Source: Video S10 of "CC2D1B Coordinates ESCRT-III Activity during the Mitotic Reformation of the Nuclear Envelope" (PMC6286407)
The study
The authors use live imaging of human cell lines, gene silencing and biochemistry to ask what CC2D1B, a protein that binds ESCRT-III subunits, does when the nuclear envelope reforms at the end of mitosis. ESCRT-III is membrane-remodelling machinery that helps seal this envelope.

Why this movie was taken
To compare an ESCRT-III subunit in dividing cells with and without CC2D1B. HCT116 cells stably express H2B-mCherry (red, chromatin) and a GFP-tagged ESCRT-III subunit (green): CHMP2A-L-GFP if Video S10, CHMP4B-L-GFP if Video S9. L is a flexible linker. Two single-panel clips play one after the other: control siRNA (labelled siCtrl), then CC2D1B siRNA (labelled siCC2D1B). Spinning disk confocal, 100x objective, one image every 15 s. No clock or scale bar is visible in the two frames checked.

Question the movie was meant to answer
Where and when does the green signal appear relative to the chromatin and the progress of division, and does this differ between the two treatments?

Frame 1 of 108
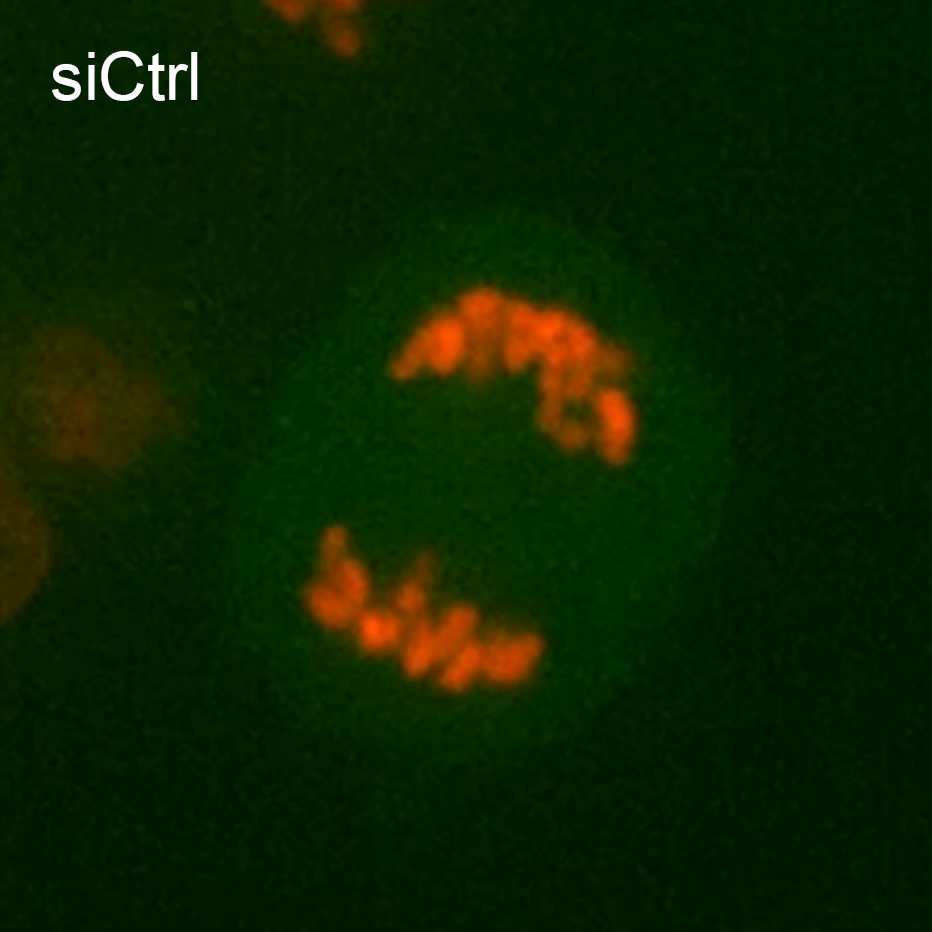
This control-siRNA HCT116 cell is in anaphase: its sister chromatids have parted into two sets that bow toward opposite poles. H2B-mCherry still resolves individual condensed arms, some trailing toward the midzone as kinetochore microtubules would pull the centromeres ahead. The cell remains rounded, with no cleavage furrow evident.

From other work, human cells dismantle the nuclear envelope on entering mitosis, then ER-derived membrane spreads over the chromatin discs in late anaphase. Holes persist where spindle microtubules pass through. ESCRT-III subunits sit in the cytosol as inactive monomers until they are recruited, through CHMP7 and the inner-membrane protein LEM2, to polymerise at these holes (PMC8324300). There they help constrict the membrane, while the ATPase VPS4 remodels the polymers and a second ESCRT-recruited ATPase, spastin, severs the microtubules (PMC12607486). The experiment asks whether CC2D1B, which binds ESCRT-III subunits, governs when and where this assembly happens.

Here the tagged subunit, probably CHMP4B, though CHMP2A is not excluded, is dim and diffuse through the cytoplasm, with no foci or rim on either chromatin set, so no concentrated assembly is detectable in this plane. That fits a stage before sealing. GFP marks ESCRT-III rather than membrane, so the frame cannot show how much envelope has already reached the chromosomes.

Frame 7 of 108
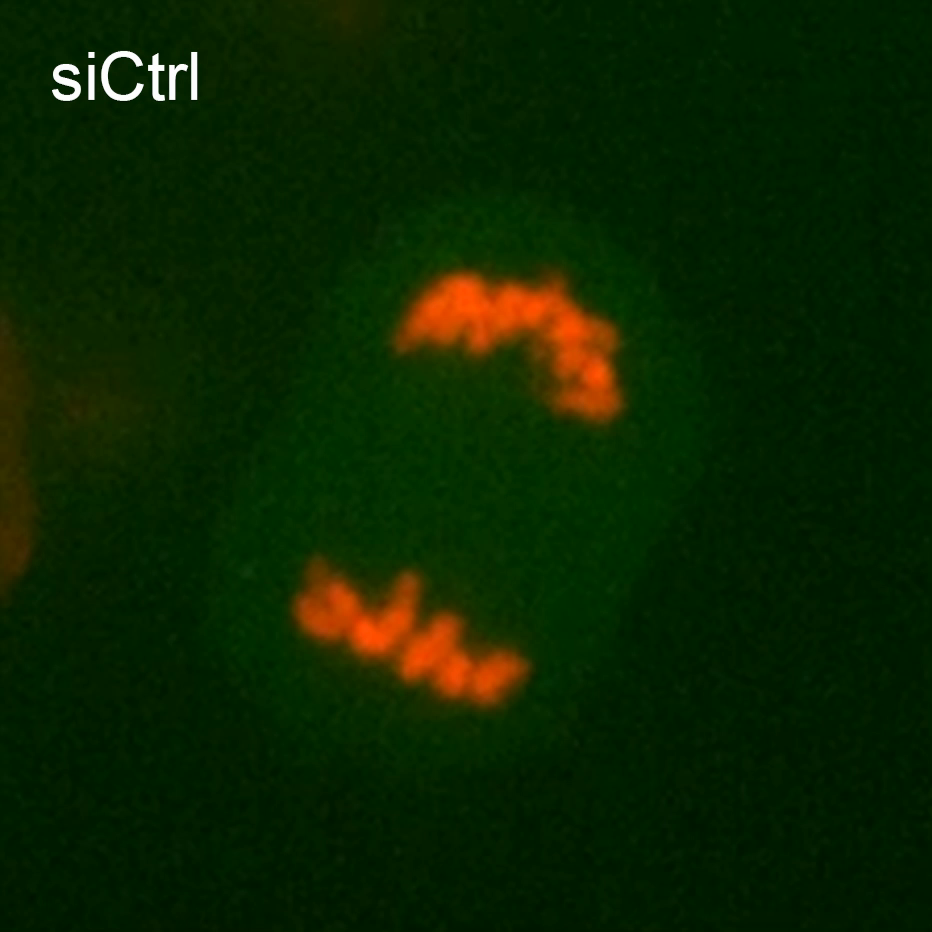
Over these 90 seconds the control cell moves further through anaphase, and the chromatin begins to gather into two compact discs. The sister sets move about an eighth farther apart while the cell lengthens along the same axis, which fits spindle elongation (anaphase B), although the spindle is unlabelled. The looped arms at one end of the upper set draw into the main mass, and the lower set's trailing arms shorten. Chromosome clustering probably contributes: in other animal cells, BAF dimers cross-bridge chromosomes so that one envelope encloses them all (PMC11835388).

The equator has narrowed by about a tenth and one flank has flattened, without a clear furrow. This probably marks early cortical contraction, driven by RhoA and myosin II in other animal cells, though elongation alone could contribute.

The ESCRT-III subunit remains diffuse, with no persistent focus or rim at chromatin. In this plane, chromosome separation and initial compaction therefore precede any detectable ESCRT-III assembly.

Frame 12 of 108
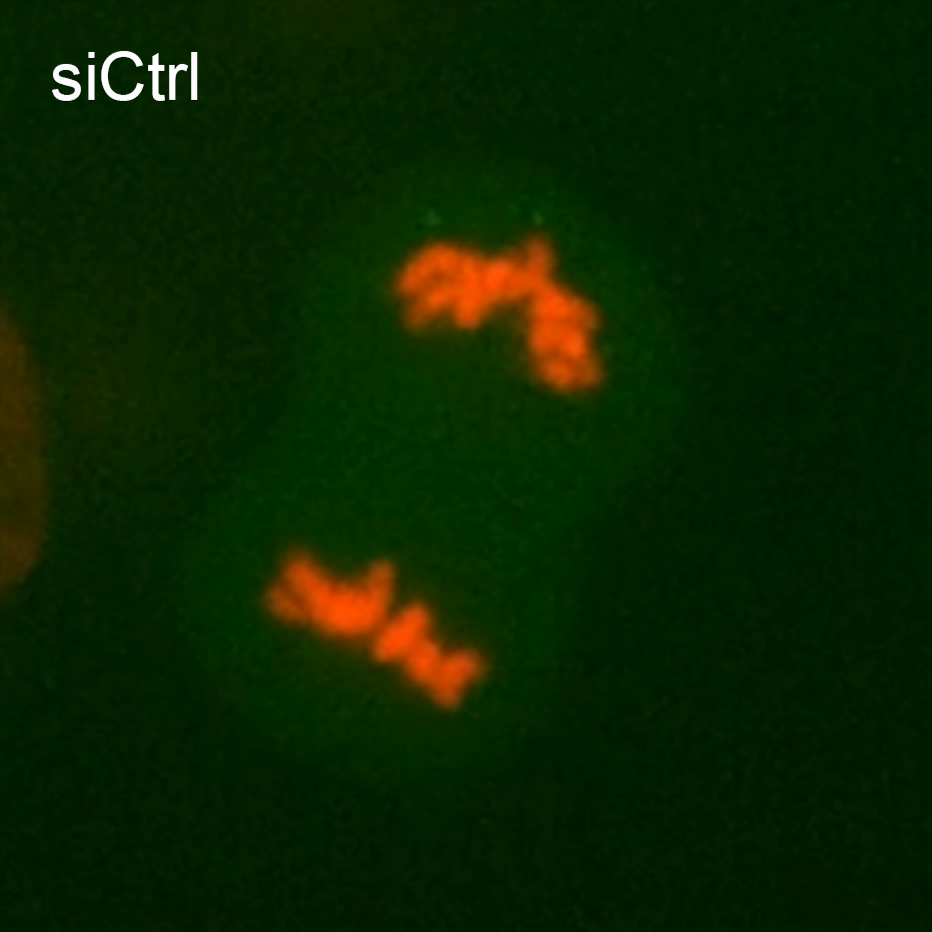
The control cell has begun cytokinesis while the sister chromatin sets are still moving apart. The flank that had flattened at the equator now dips inward, and the opposite flank indents more gently, which supports the earlier reading of cortical contraction over elongation alone. An actomyosin ring is probably constricting there, positioned by RhoA signalling from the central spindle. The chromatin sets separate by a further several percent over 75 seconds, as expected from continuing anaphase B. Each set narrows slightly, but chromosome arms and gaps remain visible, so compaction is incomplete.

The ESCRT-III subunit is still mostly diffuse. A few faint puncta appear in the polar cytoplasm beyond one chromatin set, clearest now as two spots separated from the chromatin. These could be endosomes, where ESCRT-III also acts and which often gather near spindle poles, but no marker confirms this. Neither chromatin set has a rim or persistent focus, so in this plane furrowing starts before detectable ESCRT-III assembly at the chromatin.

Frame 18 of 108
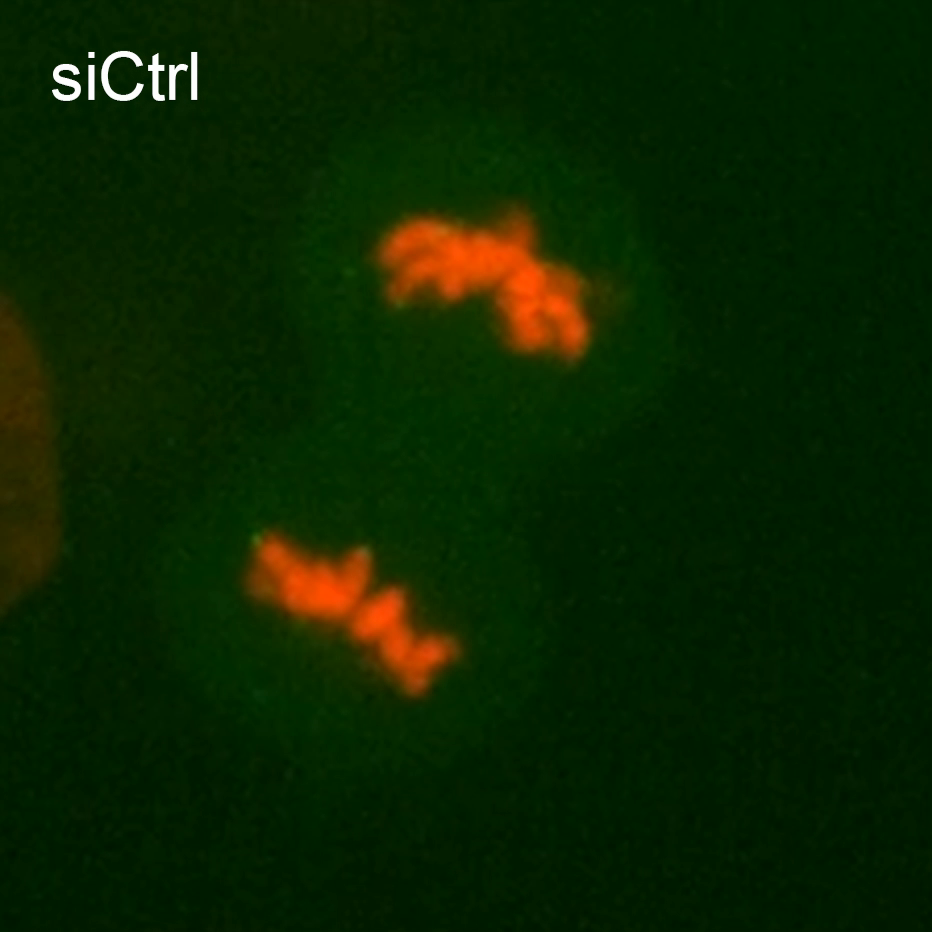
The control cell may now be starting to recruit ESCRT-III to its chromatin. Small, dim foci of the tagged subunit touch both sets: one on the poleward face of the upper set, seen for about 30 seconds, and one at an outer tip of the lower set, seen for about 15 seconds. Fainter ones have just appeared at other arm tips, including tips facing the midzone. If they last, they probably mark the first polymers at membrane holes, where CHMP7 and LEM2 recruit ESCRT-III in other human cells. Passing endosomes remain possible, because the puncta away from chromatin shift and fade within a few frames, as vesicles leaving the plane would. Most of the subunit remains diffuse.

Meanwhile the furrow deepens on both flanks, as continued actomyosin constriction would produce. Chromosome separation is slowing, gaining only a few percent in 90 seconds, so anaphase B is probably nearly complete. The upper set's two limbs draw together and its arch flattens, bringing chromosomes closer into one mass before enclosure.

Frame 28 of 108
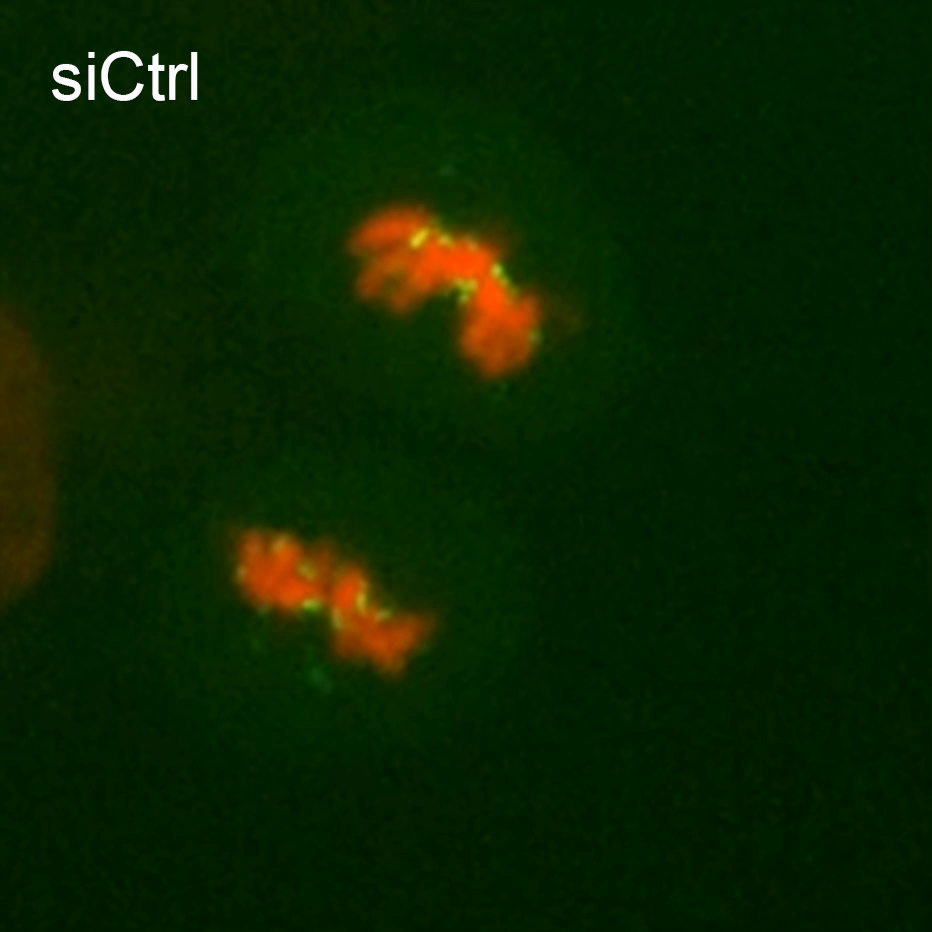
The control cell now recruits ESCRT-III strongly to both chromatin sets. Over 150 seconds, the upper set's poleward focus persists and brightens into a row of foci along the central surface, and foci then also fill its midzone-facing concavity. The lower set follows slightly later, with foci gathering around its central gap and along both faces. This supports the earlier reading of real recruitment for the poleward focus, but the lower set's arm-tip focus fades, so not every early spot became a lasting site.

The outer lobes carry fewer foci. In other human cells, spindle microtubules delay envelope closure over this central "core" region, so ESCRT-III is probably polymerising around microtubule-filled holes there. Separate foci, rather than a continuous rim, fit that model, though neither membrane nor microtubules are labelled.

The furrow has ingressed until the daughters look nearly separate. The chromatin sets no longer move apart and sit slightly closer together, so anaphase B has ended. The upper set's lobes round up and their edges smooth. In this cell, strong ESCRT-III assembly therefore coincides with late furrowing.

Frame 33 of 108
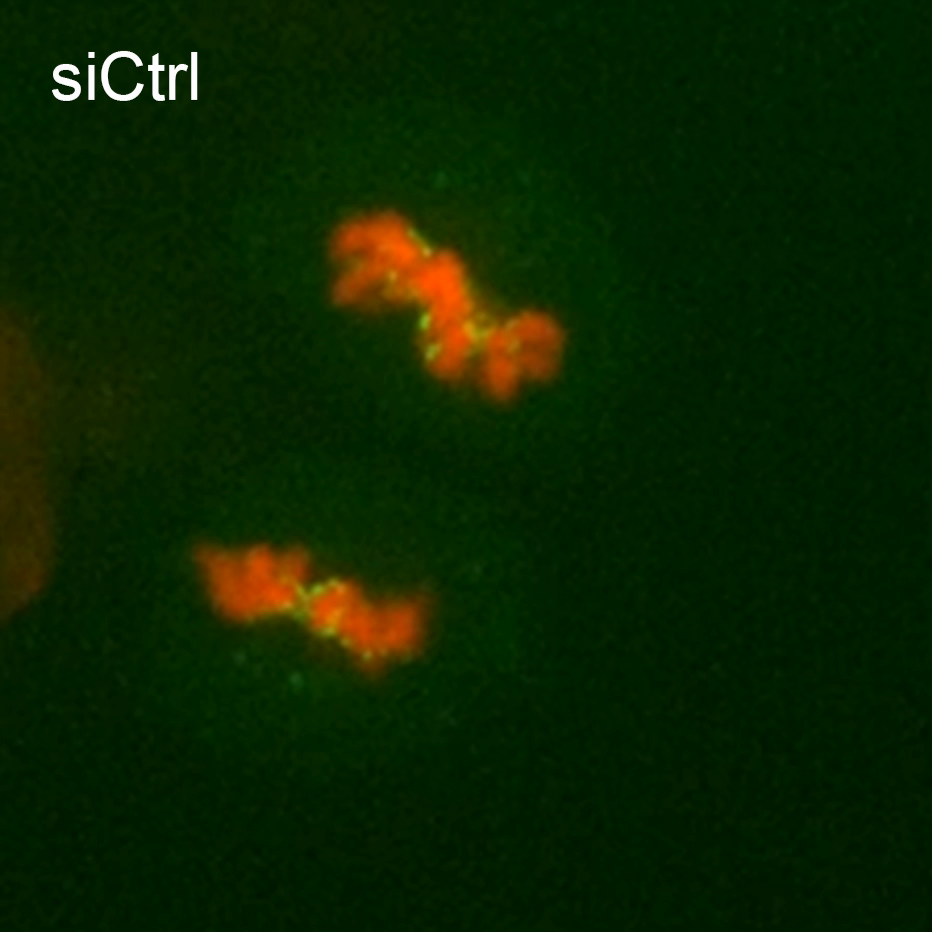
The control cell keeps ESCRT-III assembled at both chromatin sets for these 75 seconds, and the assembly becomes more confined to their central regions. In the lower set, foci on one outer lobe fade while those around the central gap draw into a tight cluster. This strengthens the core-region reading: the lobes' envelope may already be closed while the centre is still being sealed.

Individual foci brighten, dim or shift between successive 15-second images, although the zone as a whole persists. VPS4-driven subunit exchange and completion of single holes would both produce this, but so would foci leaving the plane.

The upper set gains a lobe at one end, with foci in the cleft beside it. That lobe sharpens from a blur, so the chromatin is probably tilting into the plane, and the foci there need not be new. The sets separate no further, and no ESCRT-III focus is evident between the daughters, where it assembles for abscission in other human cells.

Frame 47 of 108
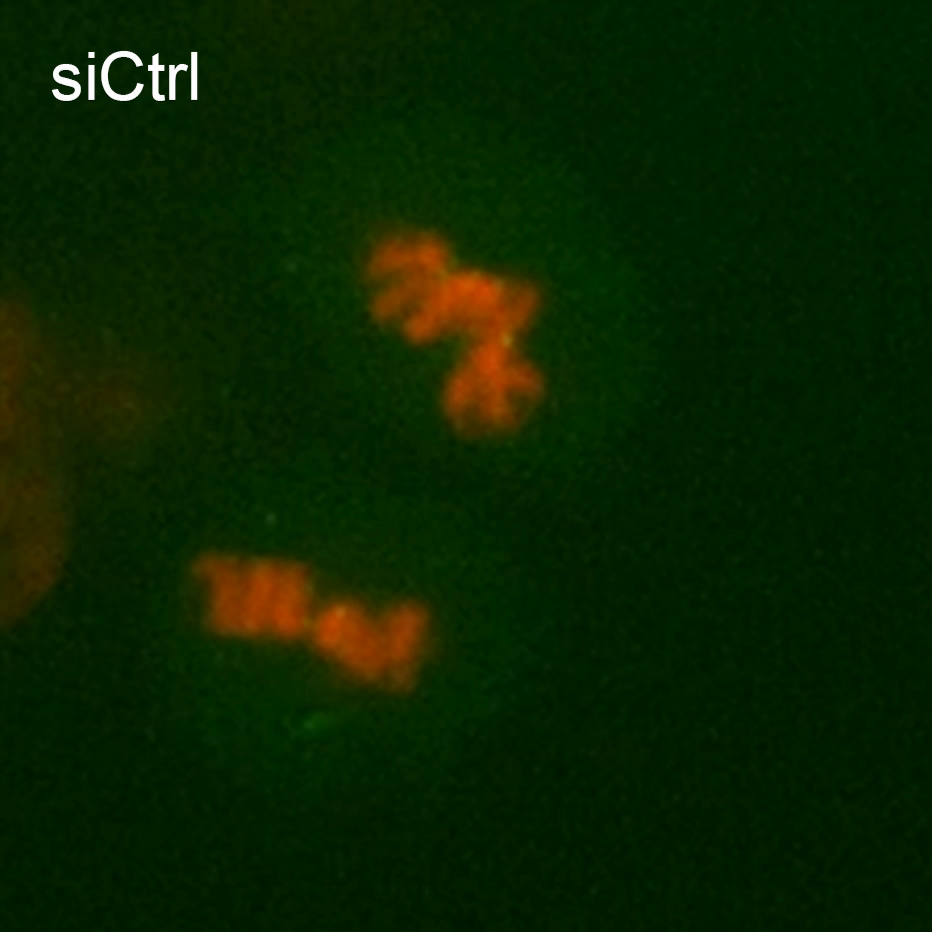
The control cell now clears ESCRT-III from its chromatin, nearly eight minutes after the first lasting focus appeared. Over these 210 seconds, foci thin out progressively on both sets, the lower one slightly ahead. The last ones sit in the lower set's central gap and the upper set's clefts, and only faint traces remain. Late persistence there further supports the core region as the last to be sealed.

VPS4 is probably disassembling the polymers as holes close, although envelope integrity is not measured here. Bleaching alone is unlikely, because the diffuse cytoplasmic pool remains visible. The upper set tilts, losing one lobe from the plane, but the lower set keeps its overall outline while losing its foci, so drift cannot explain everything.

The chromatin dims and the lower set thickens slightly, consistent with early decondensation, though H2B-mCherry bleaching could contribute to the dimming. Cytoplasmic puncta still come and go, probably endosomes, and no abscission focus appears between the daughters.

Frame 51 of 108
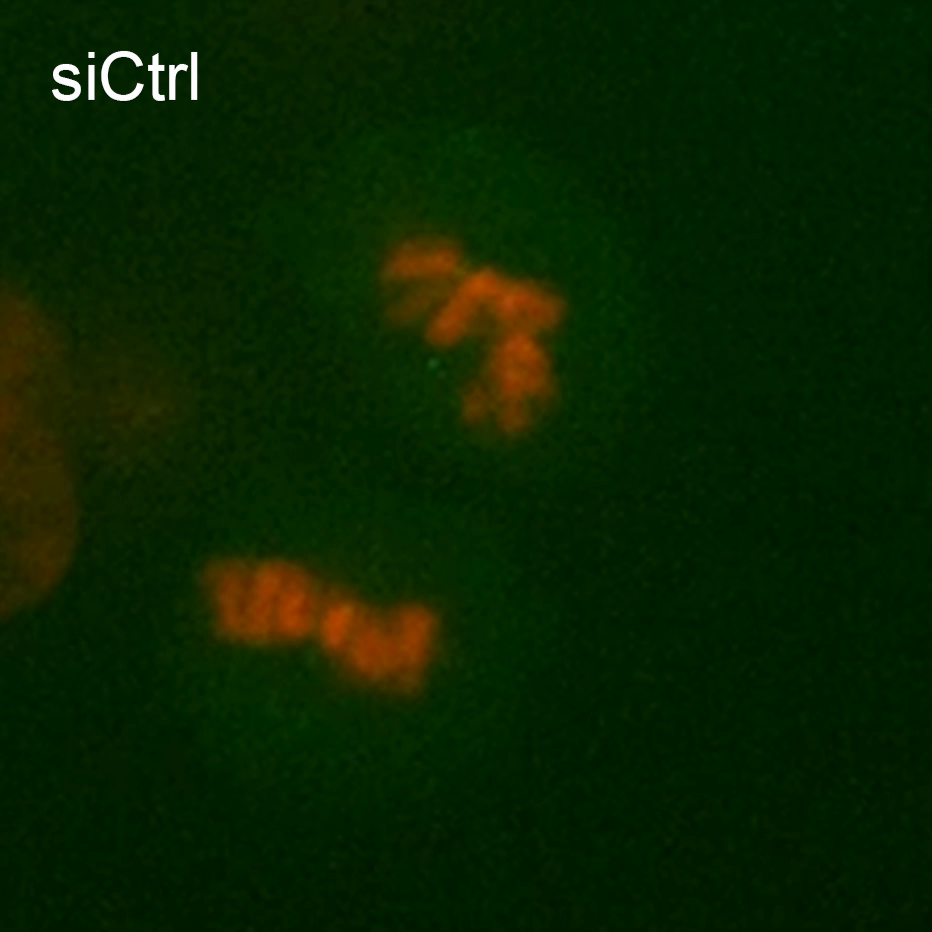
The control cell has almost finished clearing ESCRT-III from its chromatin. Over these 60 seconds, the bright focus in one cleft of the upper set weakens and then disappears, and the lower set's central-gap focus fades to little above background. The diffuse cytoplasmic pool remains, which fits VPS4 returning subunits to the cytosol as the last holes close. Upper-set tilting could hide some foci, but the lower set barely changes shape. Measured from the first lasting poleward focus, the chromatin assembly spans a little over eight minutes.

A small punctum appears in the last 15 to 30 seconds in the cytoplasm on the upper set's midzone-facing side. It is away from both chromatin and the boundary between daughters, so it is probably an endosome, not a sealing or abscission site.

Both chromatin sets remain lobed, so rounding into interphase-like nuclei lags behind ESCRT-III removal.

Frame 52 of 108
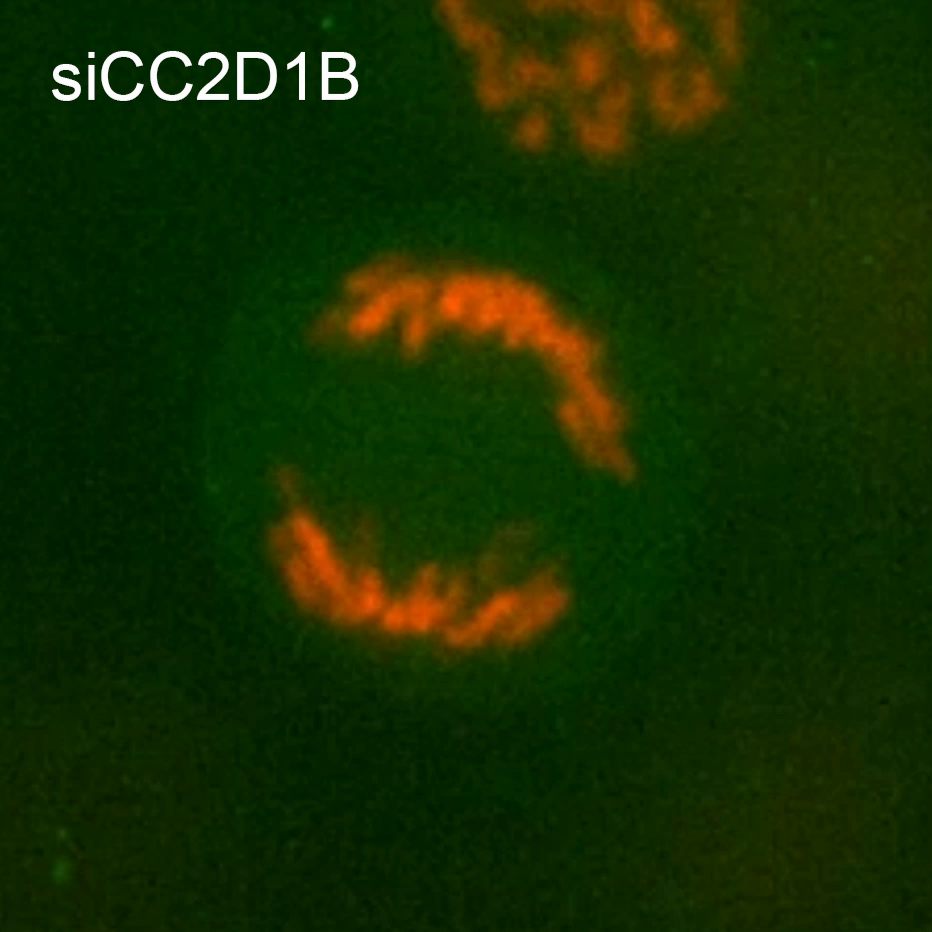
A different cell, treated with CC2D1B siRNA, now starts the comparison, so the change from the last frame is a change of clip and not a response. This cell is in anaphase: its sister chromatids have already parted into two sets that arch toward opposite poles, with arms still trailing into the midzone and no chromosome left between them in this plane. The cell is rounded without a furrow, much like the control at its start, so segregation has got this far despite the treatment.

The ESCRT-III subunit is diffuse through the cytoplasm, with no focus or rim on either set. CC2D1B loss has therefore not caused detectable assembly at chromatin by this stage. If CC2D1B normally restrains polymerisation, foci should appear earlier than in the control; if it promotes assembly, later or fewer. Chromosome separation and furrowing give the better clock, as the two clips may not start at exactly the same moment.

A neighbouring cell has condensed chromosomes and is probably entering mitosis.

